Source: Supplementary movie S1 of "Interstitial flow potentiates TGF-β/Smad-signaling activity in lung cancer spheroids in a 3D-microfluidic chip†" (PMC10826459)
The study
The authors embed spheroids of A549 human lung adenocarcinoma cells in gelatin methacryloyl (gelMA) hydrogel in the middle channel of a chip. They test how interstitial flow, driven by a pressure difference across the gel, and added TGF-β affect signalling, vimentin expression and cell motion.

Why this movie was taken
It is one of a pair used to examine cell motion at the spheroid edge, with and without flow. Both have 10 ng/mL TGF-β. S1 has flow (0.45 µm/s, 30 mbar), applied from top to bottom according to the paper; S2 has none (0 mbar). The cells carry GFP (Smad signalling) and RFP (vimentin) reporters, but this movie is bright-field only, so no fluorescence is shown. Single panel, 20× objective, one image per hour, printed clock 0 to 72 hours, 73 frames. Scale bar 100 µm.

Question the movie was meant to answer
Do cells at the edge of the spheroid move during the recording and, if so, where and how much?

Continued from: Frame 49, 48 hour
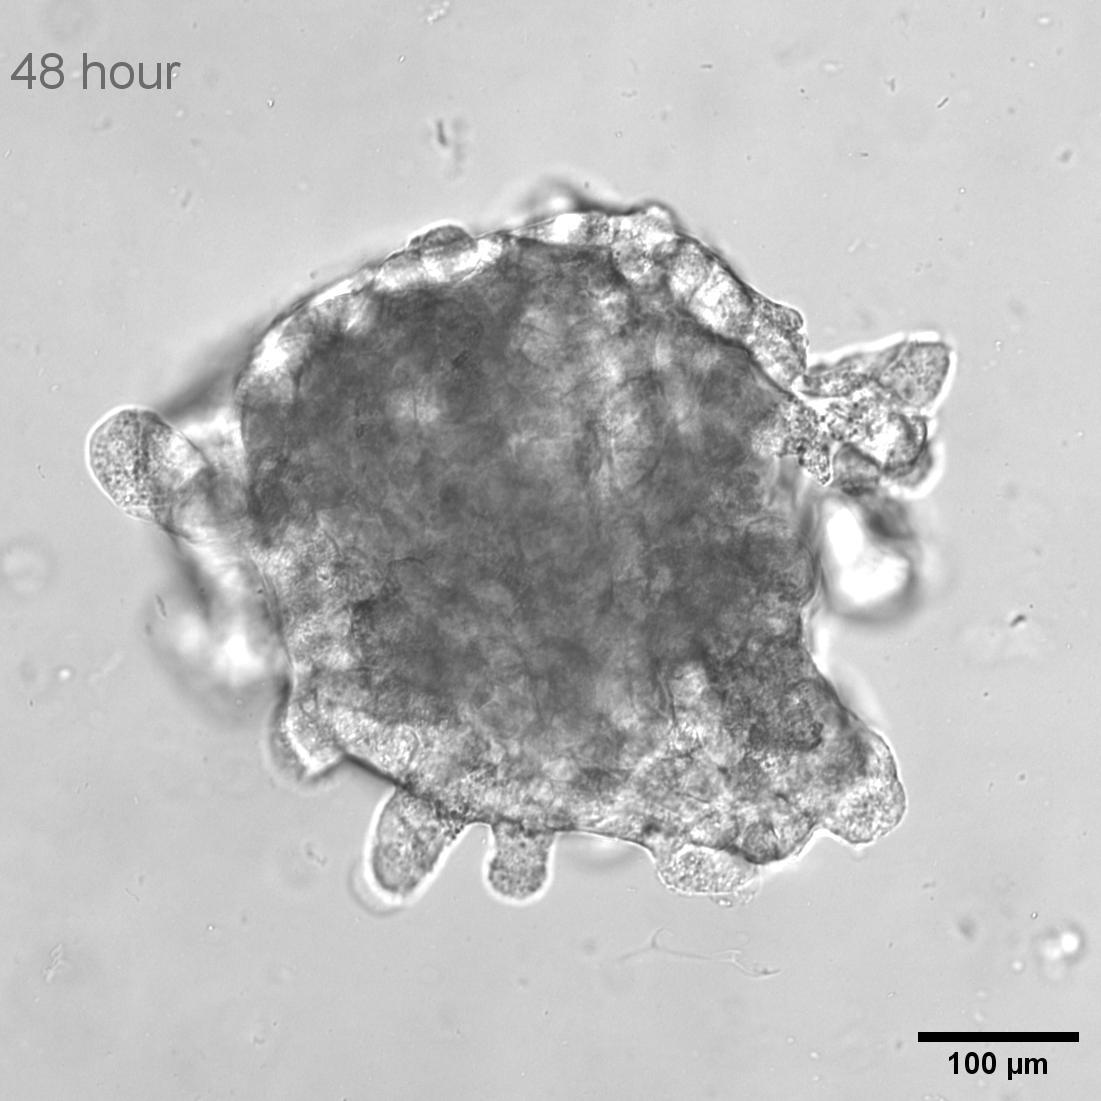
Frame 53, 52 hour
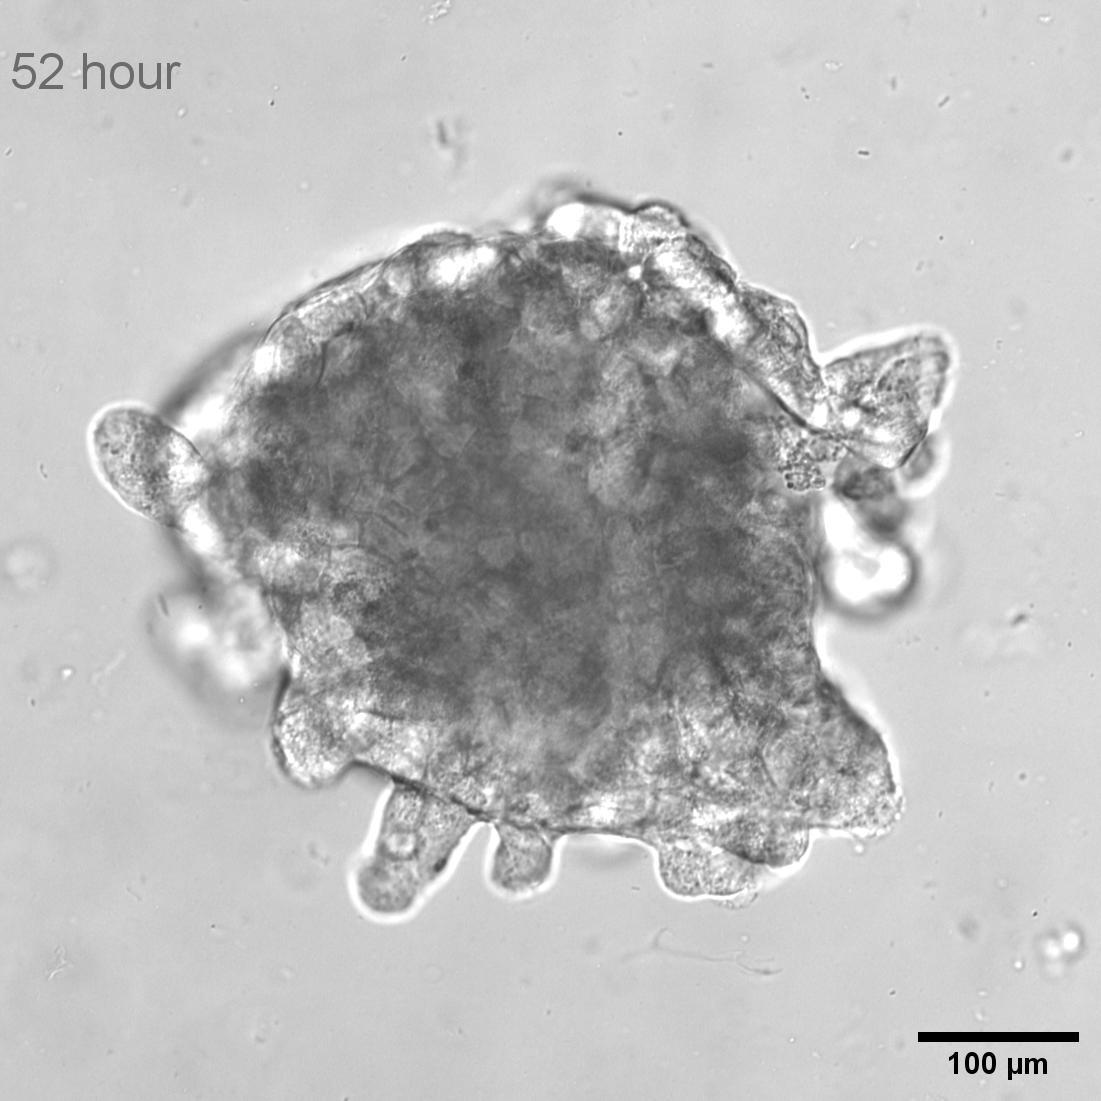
The spheroid's cells are spreading back against the gel wall, largely reversing the rounding and sorting of 48 hours. On the chain-bearing flank, the core's smooth border breaks up by 50 hours as granular cells fill the space outside it. The chain itself, now a broad two-cell bulge, reaches about 8 µm beyond its 2-hour outline relative to distant gel. Nearby gel specks lie about 3–5 µm outward too, so the cells may be pushing or stretching the gel rather than penetrating it. Along the upper rim beside the lobe, round cells flatten into a continuous layer, though the dark border beneath persists. In the lobe, the irregular cluster merges visually into a broad, smooth-edged wedge from 50 hours, probably through adhesion and spreading. Small granular bodies remain at its base, possibly fragments of a dying cell.

On the lower border, a cell refills the pocket at the corner below the chain between 50 and 52 hours. The neighbouring column's end cell reoccupies its clear cap by 51 hours, its tip roughly 10 µm beyond its 48-hour position but still within the pocket's original outline, so this is refilling. The lobe tip does not advance, and sustained invasion is not shown.

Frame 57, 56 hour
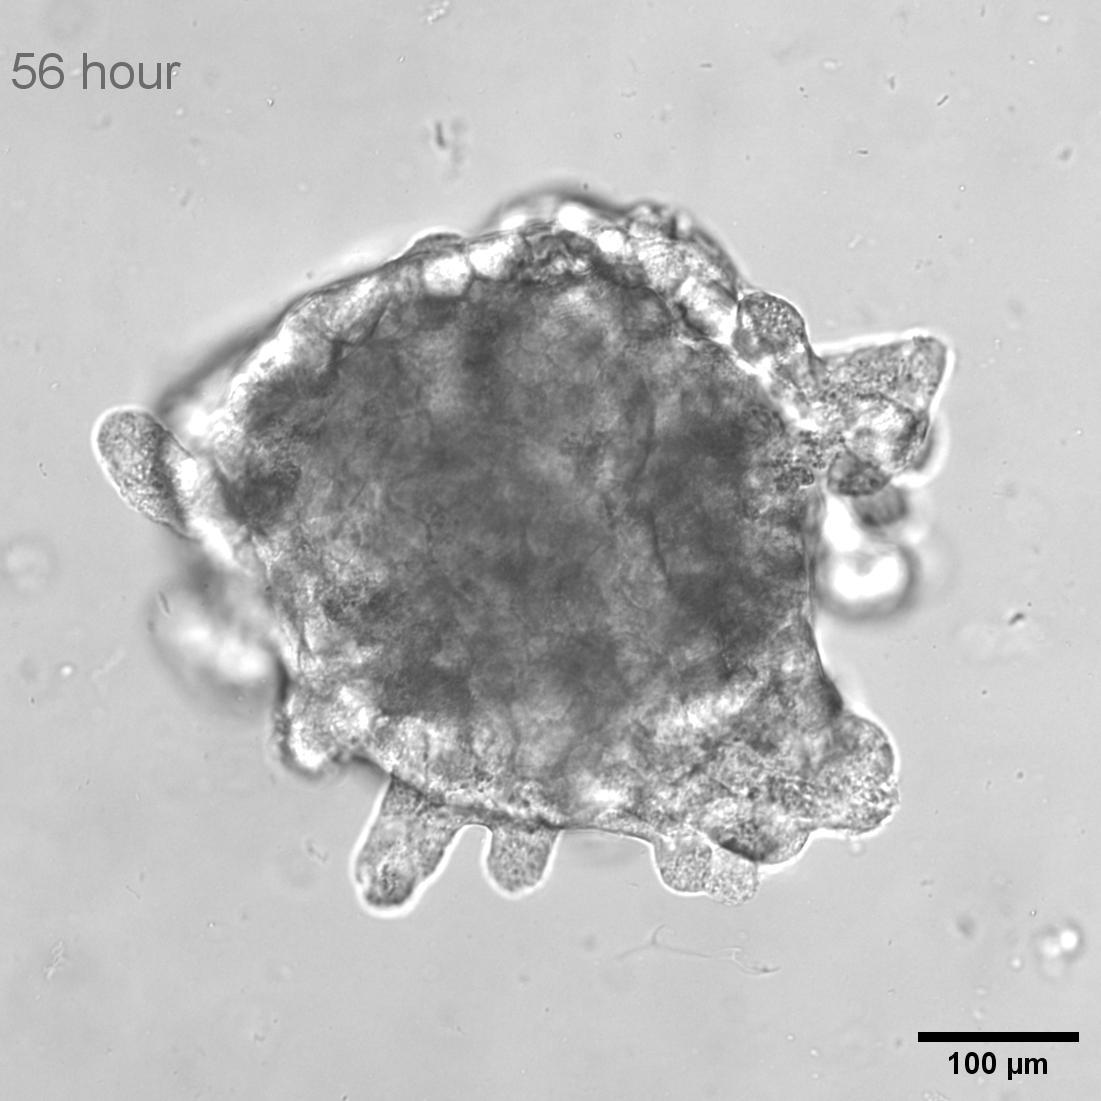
The rim cells are rounding up and withdrawing again, so the spreading at 52 hours was another brief phase. The pocket at the corner below the chain empties by 53 hours, leaving a shrunken, granular edge. At the opposite corner, one smooth bulge divides into knobby, granular cells from 53 hours, and by 56 a round body stands out on its flank; contractile tension probably overcomes adhesion here. The adjoining lower bulge resolves into two cells by 54 hours.

In the lobe, a round cell reappears beneath the wedge by 55 hours, so the wedge was tightly pressed cells rather than a lasting merger. A flattened cell beside the lobe's base also rounds up. Round cells line the upper rim outside a darker core, repeating the earlier sorting, while long seams persist inside the core, perhaps between cell groups; focus may contribute to both.

The column's end cell elongates, then its tip draws back about 5 µm with dark granules inside, so its 52-hour advance was not sustained. No clear invasion is visible.

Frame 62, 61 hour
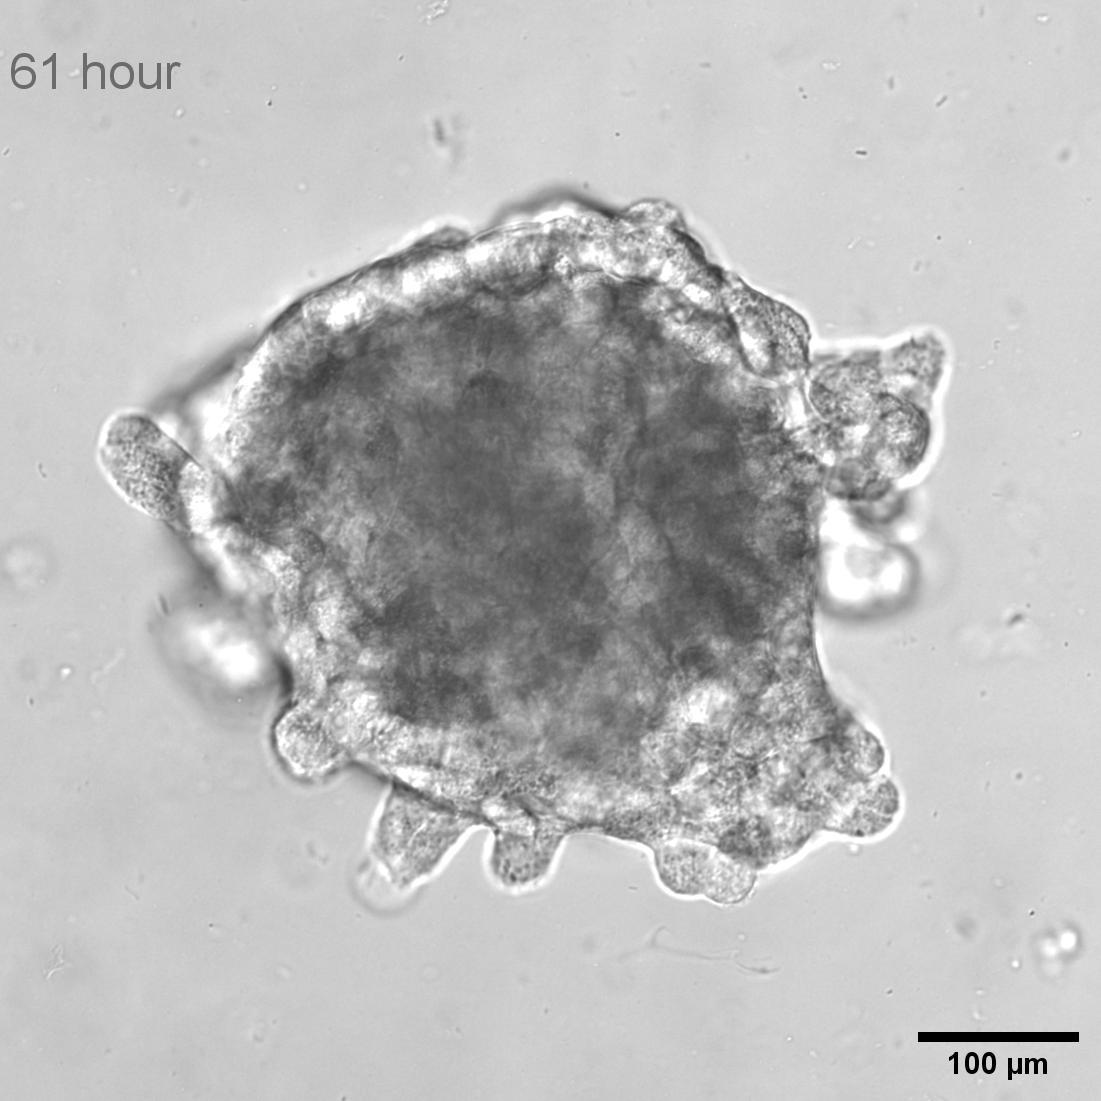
The rim cells are still switching between spreading and rounding, but different sites are out of step, which argues against one spheroid-wide trigger for these changes. Cells along the upper rim flatten into a more continuous layer by 58 hours, and the round cell beside the lobe's base stretches along the gel wall. At the opposite lower corner, knobby cells merge visually into a smooth bulge through 60 hours, then separate into two round cells within an hour, probably as cortical tension pulls loosened contacts apart.

The lobe's wedge breaks up by 60–61 hours into a rounded cluster near its base and a small cell left in the stationary tip. A cell refills the corner pocket below the chain by 58 hours and stands out as a ball at 61. The chain's outer cell narrows, and its tip is now about 10 µm behind its 52-hour position, so that outward bulge was not sustained.

On the lower border, the column's end cell narrows, then withdraws roughly 20 µm between 59 and 61 hours, leaving a clear cap with granular remnants, perhaps shed membrane or debris. The gel keeps the old tip's outline, so the cell retreats upstream if this is the flow movie. No new invasion is visible.

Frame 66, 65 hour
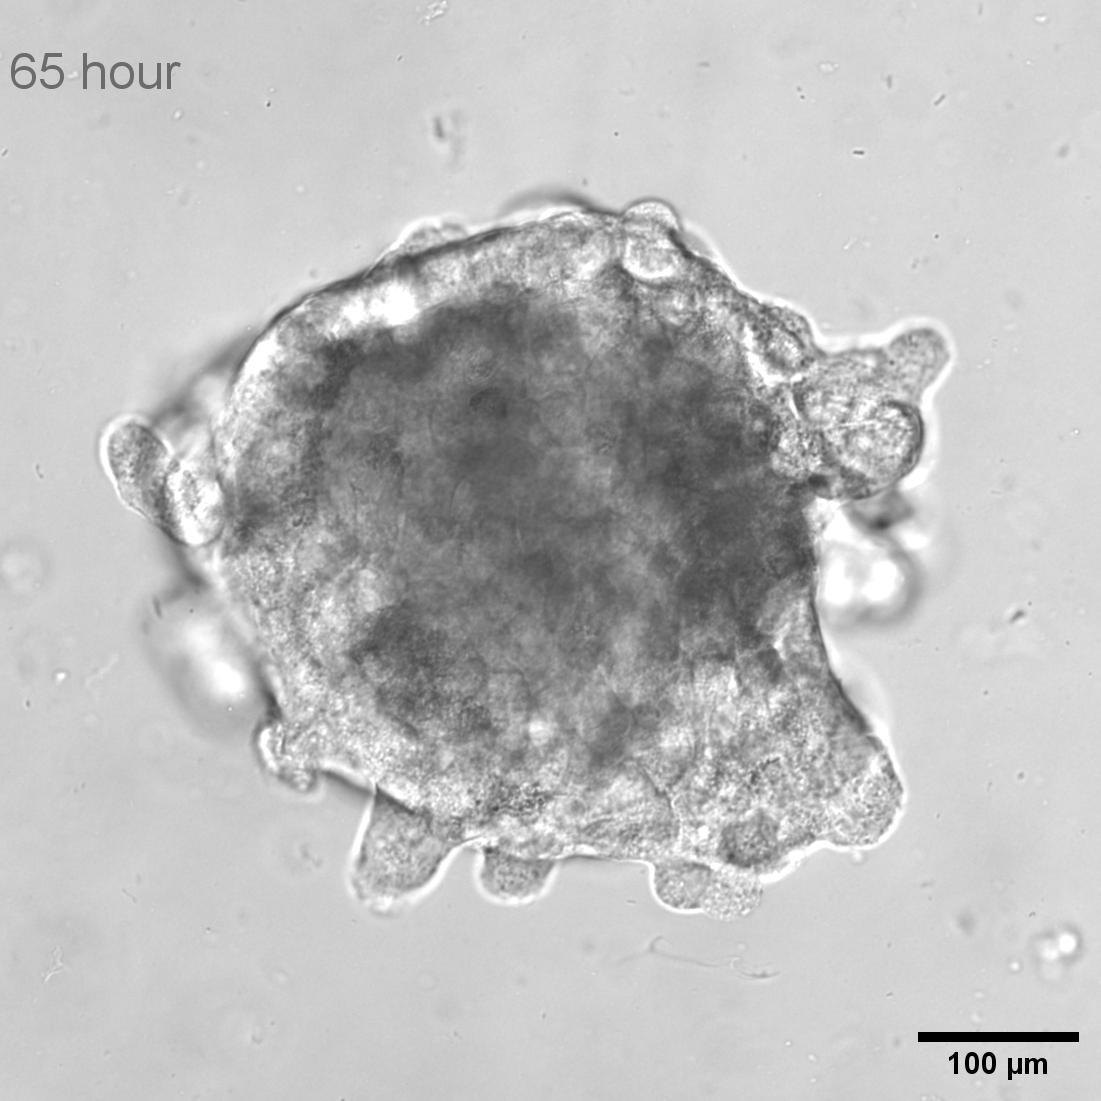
Cells over much of the rim change shape together between 64 and 65 hours, unlike the out-of-step changes before. Gel specks also jump by 1–5 µm in different directions in that hour, and the gel's shortening along the flow axis eases from about 1.1% to 0.6%. A shared disturbance of the chip, such as a medium or pressure change, is therefore a likely trigger, though a focus change may add to the difference.

The column's end cell first withdraws further, leaving a clear cap about 30 µm deep by 63–64 hours; then granular cell material refills it to about the old tip within that one hour, favouring retraction and re-entry over death. Meanwhile, the ball in the corner pocket below the chain shrinks to a granular edge, so the response differs by site. On the flank below the chain, lumpy cells flatten into a smoother layer. The lower bulges nearer the corner reach about 6–9 µm farther out, only slightly past their starting outline.

The inner chain cell rounds up from 63 hours and stands distinct, confirming that the two cells had not fused. The small cell in the lobe's tip balls up by 64 hours, then spreads back. At the opposite corner, two round cells draw into a smoother bulge. Invasion remains unproven.

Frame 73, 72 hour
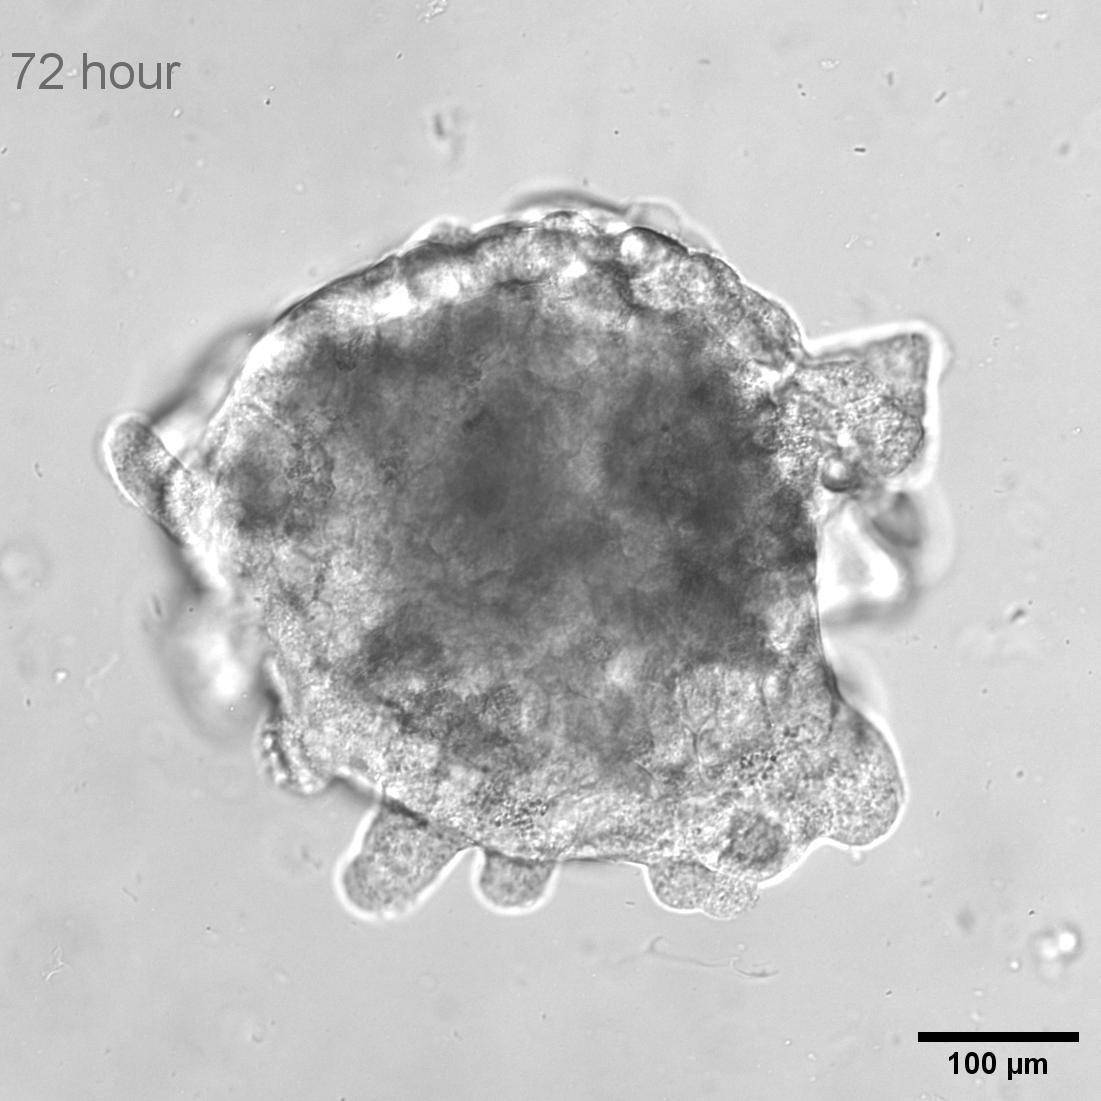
The rim cells finish the recording still spreading into some pockets and withdrawing from others. In the lobe, round cells stay distinct through 68 hours, then press into a broad triangular wedge by 71–72, probably through renewed adhesion. A small dark sphere at its base could be a shed cell fragment. The inner chain cell flattens back into the rim by 67 hours while the outer one stays put. At the opposite lower corner, cells fill the flank dome, but those beneath the upper dome withdraw from about 70 hours, leaving it clear. The gel's shortening keeps easing, to about 0.3% along the flow axis.

A dark granular patch beside the chain sharpens from 66 hours; stressed or dying cells are possible, although focus may contribute.

The column's end cell broadens, and it and the middle bulge reach roughly 5–10 µm farther out than at 65 hours. Relative to the gel this brings the middle bulge back to its 0-hour outline and leaves the column at or just inside its own, so both refill old space. Over 72 hours, then, edge cells move locally by up to tens of micrometres, mostly reversibly, without clear sustained invasion or downstream migration in this focal plane. This movie alone cannot separate effects of TGF-β or flow.

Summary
A549 cells form a cohesive spheroid inside gelMA, where adhesion, probably balanced against actomyosin contractility, sets the shape of rim cells and the gel confines them. The blunt bulges, lobe and chain were already present at 0 hours. By 2–4 hours several rim cells had rounded, separated and shrunk, too soon for EMT to be the likely main cause, and one left a clear dome in the gel. From about 4 to 26 hours much of the rim was nearly still: granules in the middle lower bulge and lobe tip kept their pattern, while other cells in the lobe and at one corner kept rearranging. A smoother core emerged inside this granular rim from 14 hours. Between about 22 and 35 hours the still sites became active one after another. After that, cells spread, rounded, withdrew and re-entered pockets, mostly out of step; for example, they moved into a flank gap and an upper dome at 38–39 hours. One change, at 64–65 hours, affected much of the spheroid and the gel together. By 72 hours most rim cells formed smoother, continuous masses. Bright-field cannot show whether Smad signalling or vimentin contributed.

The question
Edge cells do move, in the lobe, chain, upper rim, lower corners, column and lower bulges, by roughly 10–50 µm locally. Strong hour-to-hour change occupies about a quarter of the rim at 4–10 hours, three quarters at 34–46 and about half after 58. It is not concentrated on the upper side; from 28 to 48 hours the lower border and chain flank change at least as much. Most motion is reversible. The gel itself shifts by several micrometres, so tips are best judged against its specks: the middle bulge ends near where it began, the column within about 10 µm inside its start, the neighbouring lower tips less than about 10 µm farther out, the lobe tip about 10–15 µm closer in, and the chain tip, after bulging about 8 µm by 52 hours, about 5 µm inside its start. The movie clearly answers whether cells move, but only partly where and how much, because hourly images in one focal plane cannot track individual cells reliably. It shows no clear sustained invasion or downstream migration. It cannot isolate an effect of flow; rim texture in the no-flow partner also becomes more changeable after the first day and is no quieter, although its focus and spheroid differ.

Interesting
First, emptied gel pockets keep their outline for hours (column cap, 60–64 hours) to more than a day (upper dome, 1–38 hours). The dome matches the cell that filled it at 0 hours, so the gel was probably moulded around cells during embedding, giving them ready-made spaces that limit the need to degrade it. I am confident of the pockets, fairly confident of their origin. Labelled gel, embedded beads and a protease inhibitor would test this.

Second, granular rim sites stay still for most of a day, then become active and smoother. Viable cells from within may replace inert neighbours, as when a smooth cell filled the granular lobe tip at 43–45 hours, or stalled cells may recover from embedding. The delay is clear, the cause uncertain, and TGF-β could contribute. Death dye, nuclear tracking and no-TGF-β controls would separate these.

Third, the change at 64–65 hours coincides with a shift of the gel and an easing of its roughly 1% shortening along the flow axis. A handling, medium or pressure change could move both gel and cells; released cell traction is another possibility. The coincidence is clear, its cause is not. Logged pressure and medium changes, beads in the gel and ROCK inhibition would test this.

